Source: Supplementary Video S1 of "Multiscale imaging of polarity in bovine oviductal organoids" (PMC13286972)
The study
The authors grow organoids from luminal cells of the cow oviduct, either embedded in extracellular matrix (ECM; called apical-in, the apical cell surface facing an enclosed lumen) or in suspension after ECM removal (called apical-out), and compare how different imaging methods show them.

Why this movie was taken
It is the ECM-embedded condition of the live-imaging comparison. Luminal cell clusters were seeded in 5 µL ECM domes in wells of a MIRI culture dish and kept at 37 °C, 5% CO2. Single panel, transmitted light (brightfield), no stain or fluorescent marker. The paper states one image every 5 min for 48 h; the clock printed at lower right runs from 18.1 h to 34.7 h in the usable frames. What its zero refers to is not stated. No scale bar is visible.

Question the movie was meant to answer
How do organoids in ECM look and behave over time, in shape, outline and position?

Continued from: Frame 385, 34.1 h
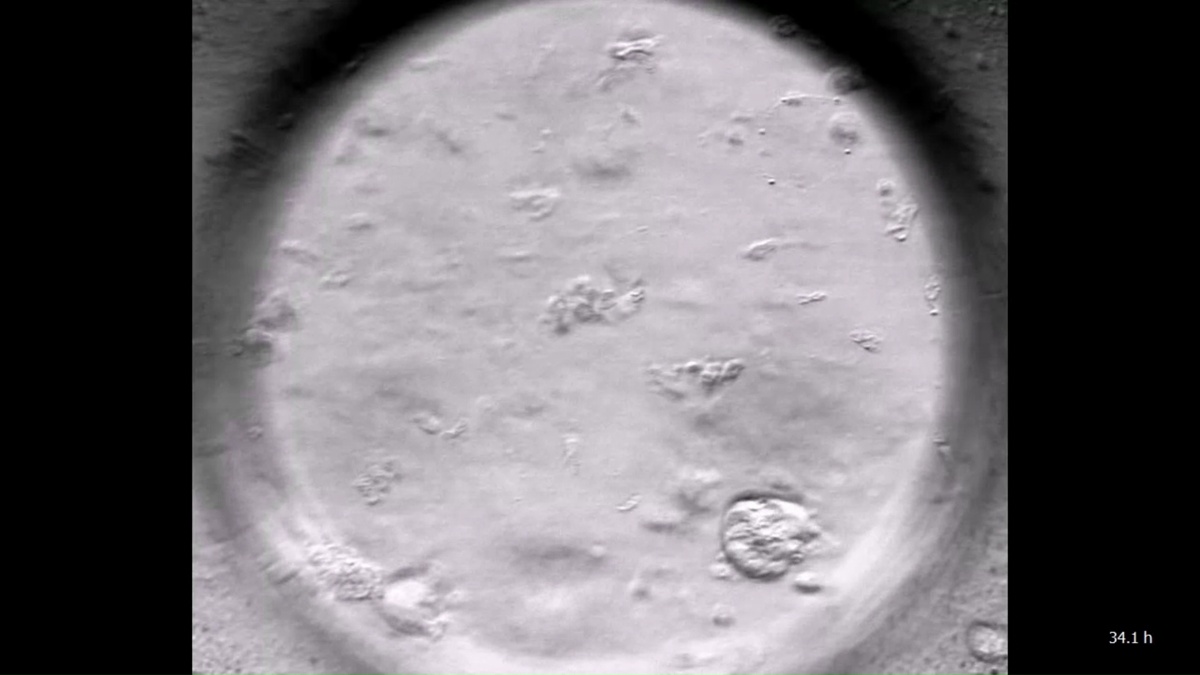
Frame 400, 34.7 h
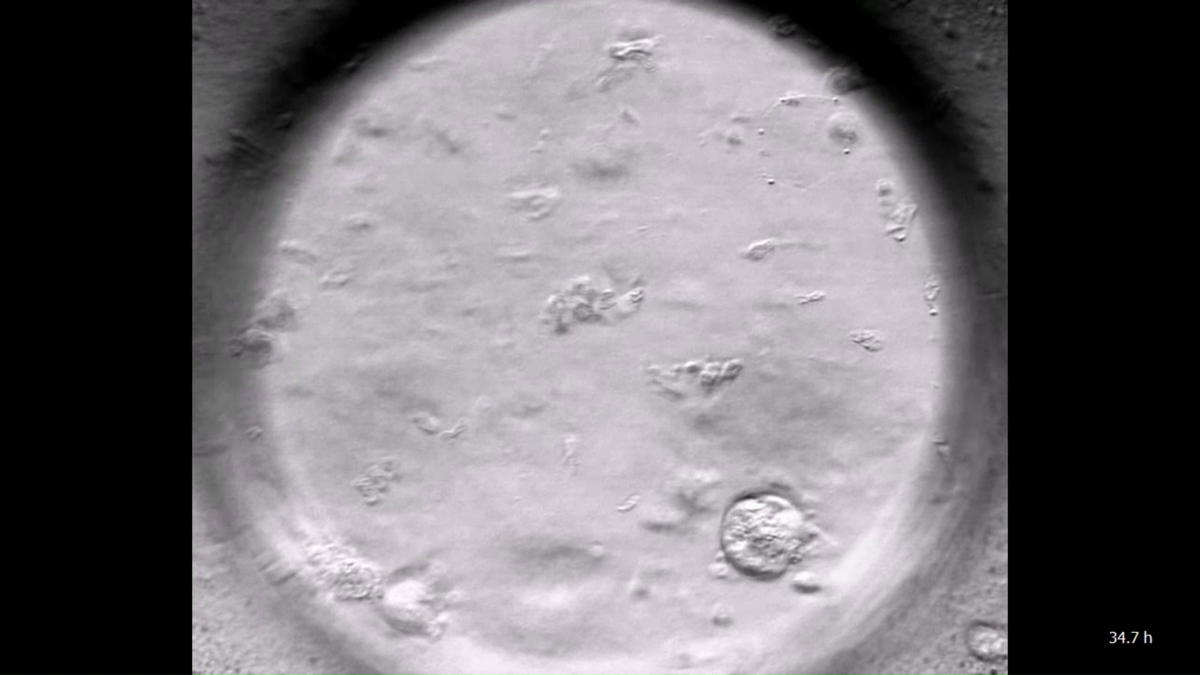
The compact sphere evens out its border over this last half hour while its contents keep rearranging. The lobe on its upper right reaches furthest at about 34.1–34.3 h, then draws in by 34.5 h, leaving a rounder, narrower outline. The interior becomes more finely granular, but a smooth patch remains at the upper right where the lobe was. Cells that had bulged outward were probably pulled back by cell–cell adhesion and cortical tension, though rotation could have carried them out of focus. No lumen can be identified.

The small right-edge cluster becomes a slightly more compact oval but does not recover its ring, so whatever formed the ring has not re-formed. The probable cyst hardly changes. The central aggregate stays anchored, now smaller on its left and made of more separate rounded bodies than at the start.

Across the movie, clusters in ECM hold their positions. The compact sphere grows to roughly one and a half times its starting area in outline, and a few clusters repeatedly change shape or relief. None shows a clear, lasting, expanding lumen, and brightfield cannot confirm apical-in polarity.

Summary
In other epithelia, matrix contact sets a cell's basal side, junctions seal an apical space and ion-driven fluid swells it. Here clusters in an ECM dome stay anchored from 18.1 to 34.7 h, and most, including the central aggregate, remain irregular.

The compact sphere near the lower edge is the most active. It grows about 24% wider and 18% taller, roughly half again in outline area, with an early gain in height and a later gain in width. It is most elongated at about 23–29 h, shortens abruptly near 31.6 h and is nearly round afterwards, apart from a brief lobe at 34.1–34.3 h. Rounded internal features come and go: upper right at 18.8–19.8 h, left at 23.9–28.2 h, upper and right at 27.7–29.2 h, and mid-left at 29.7–30.5 h. No lasting lumen is identifiable.

The probable cyst alternates between smooth and lobed but never shrinks measurably. The small right-edge cluster rounds by 23.4 h and abruptly loses its rounded part at 34.0 h. From about 26 h one cluster on the left blurs while another sharpens, so slow depth changes may contribute.

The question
The movie answers partly. Position is the clearest result: clusters share a drift of no more than about 2% of the well's width and keep their spacing to within about 1% (compare 18.1 and 34.7 h), as expected if the gel holds them. Shape and outline vary. The compact sphere keeps a mostly crisp border while its contents rearrange and it grows (18.1, 27.1, 34.7 h). The probable cyst and right-edge cluster change outline (18.1, 23.4, 32.8, 34.7 h), and most others never become smooth spheres. Bovine oviductal cells in matrix form round, cystic, apical-in organoids over about a week in other work (PMC12774516), so the lack of clear lumens may partly reflect the short time. Brightfield cannot confirm apical-in polarity, the usable frames cover about 17 of 48 h, and only one well is shown, with no suspension comparison here.

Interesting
First, the compact sphere may grow by taking in neighbours. Its top border advances over a small round cell that is distinct at 18.1 h, a low mound by 23.4 h and gone by 27.1 h, and its right border reaches the flanking cells. Confidence in the growth is high, but in incorporation low to moderate, because overlap could hide cells; mosaic membrane labelling with z-stacks would separate fusion, proliferation and swelling.

Second, the sphere's compartments appear and vanish within hours, and its relief sometimes changes abruptly between images. They could be microlumens, vacuoles, rounded cells or folds passing through focus during rotation. I am confident of the changes but not their cause. Live actin and nuclear labels in 3D, with ZO-1 staining afterwards, would test this.

Third, the right-edge cluster loses its rounded part within about 5 min at 34.0 h while neighbours stay equally sharp. Sudden collapse followed by re-expansion is known in other organoids (PMC7903752), but here nothing re-forms by 34.7 h, so rupture or loss of a cell is equally possible. Confidence in the event is high and in its cause low. Volume imaging with a fluorescent dextran and a cell-death dye would separate a burst cavity from a dying cell.

